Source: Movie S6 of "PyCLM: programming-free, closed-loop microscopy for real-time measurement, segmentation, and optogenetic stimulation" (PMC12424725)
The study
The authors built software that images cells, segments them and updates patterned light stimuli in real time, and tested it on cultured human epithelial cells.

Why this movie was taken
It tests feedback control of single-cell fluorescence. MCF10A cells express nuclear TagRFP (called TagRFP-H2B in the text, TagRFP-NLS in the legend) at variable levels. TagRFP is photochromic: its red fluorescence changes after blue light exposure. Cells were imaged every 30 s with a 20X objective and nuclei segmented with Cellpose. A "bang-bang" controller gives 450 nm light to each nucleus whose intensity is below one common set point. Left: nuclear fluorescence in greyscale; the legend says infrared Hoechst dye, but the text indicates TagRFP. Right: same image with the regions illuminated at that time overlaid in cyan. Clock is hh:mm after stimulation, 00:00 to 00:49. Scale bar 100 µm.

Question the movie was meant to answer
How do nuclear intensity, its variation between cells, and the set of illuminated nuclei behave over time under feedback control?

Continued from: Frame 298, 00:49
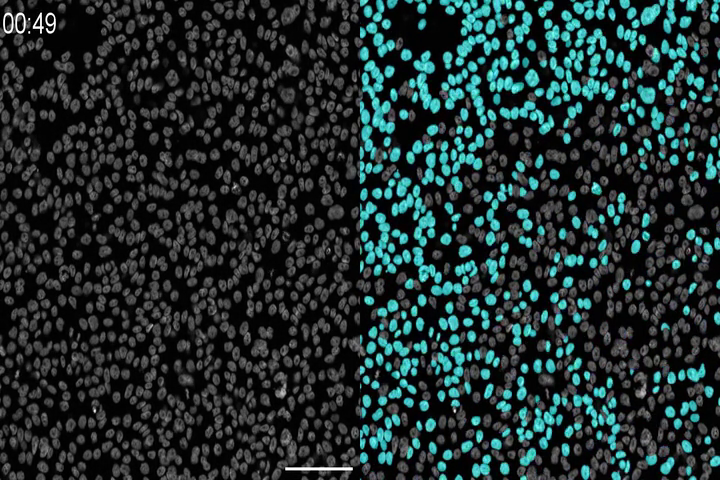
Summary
Each MCF10A nucleus holds a slowly changing pool of TagRFP, and light sets what fraction of that pool is bright. The controller doses any nucleus reading below the set point with 450 nm light, which shifts chromophores toward the bright state. The companion movie of the same field shows the switch directly: nuclei brighten within minutes under uniform blue light, lose about half their signal over ten minutes after it stops, and do so again in a second cycle.

At 00:00 nuclei are dim and uneven and nearly all are dosed. By 00:04 they are about half again as bright and nearly half are released, roughly in order of starting brightness. From about 00:10 to 00:49 mean brightness stays within a few percent while nuclei enter and leave the dosed set, typically over a few minutes. The fraction dosed swings between about 30% and 58% without damping. Cells that began dimmer are dosed more of the time, so dosing compensates for expression. Refilling and fading change a nucleus by only about 1% or less per update. The abrupt regional reversals (for example 00:07, 00:12, 00:17, 00:27 and 00:49) follow steps of several percent that affect dosed and undosed nuclei alike and coincide with changes in image sharpness, so focus shifts probably drive them. Bleaching does not visibly outpace control.

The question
The movie largely answers it. Nuclear intensity rises mostly within about five minutes and then holds near one level through 00:49. Variation between cells falls from about 20% of the mean at 00:00 to 12% at 00:04 and 8% by 00:12, then stays at 7-8%. Under uniform light or darkness in the companion movie it stays at 17-19%, so the evening-out can be credited to dosing each cell separately. The illuminated set falls from nearly all nuclei to roughly half at 00:04, then keeps changing instead of settling. About 5% of tracked nuclei, the dimmest at the start, are dosed at every update and remain about 12% below the rest. The set point itself is not given, so absolute accuracy cannot be judged, and displayed brightness may not be linear with fluorescence.

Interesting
1. Regional demand recurs in similar form because the same shift in the reading recurs. The dosing maps at 00:12, 00:28 and 00:49 are among the most alike, and each follows a dip at the upper left. Nuclei around a gap near the lower-right clump do the opposite: their reading rises at 00:12 and they go unlit, and they are dosed as a ring at 00:22. Unequal sheet height or a tilted field may interact with focus. Fairly sure; test with z-stacks, fixed cells and a light-insensitive nuclear reference.

2. Undosed nuclei fade much more slowly here, about 0.6% per update, than in full darkness in the companion movie, about 3-4%, and they fade least where more neighbours are dosed. Scattered blue light may be holding them up, although focus shifts and different light settings could contribute. Low to moderate confidence; test by dosing isolated nuclei and measuring their undosed neighbours.

3. Large nuclei differ in how long they stay above threshold: the one near the top was unlit from 00:29 until 00:34, whereas the middle-right one cycled every two to three minutes around 00:41–00:47. TagRFP content, ploidy, chromophore environment or local focus could differ. Low confidence; compare single-cell decay traces with DNA content and total TagRFP.

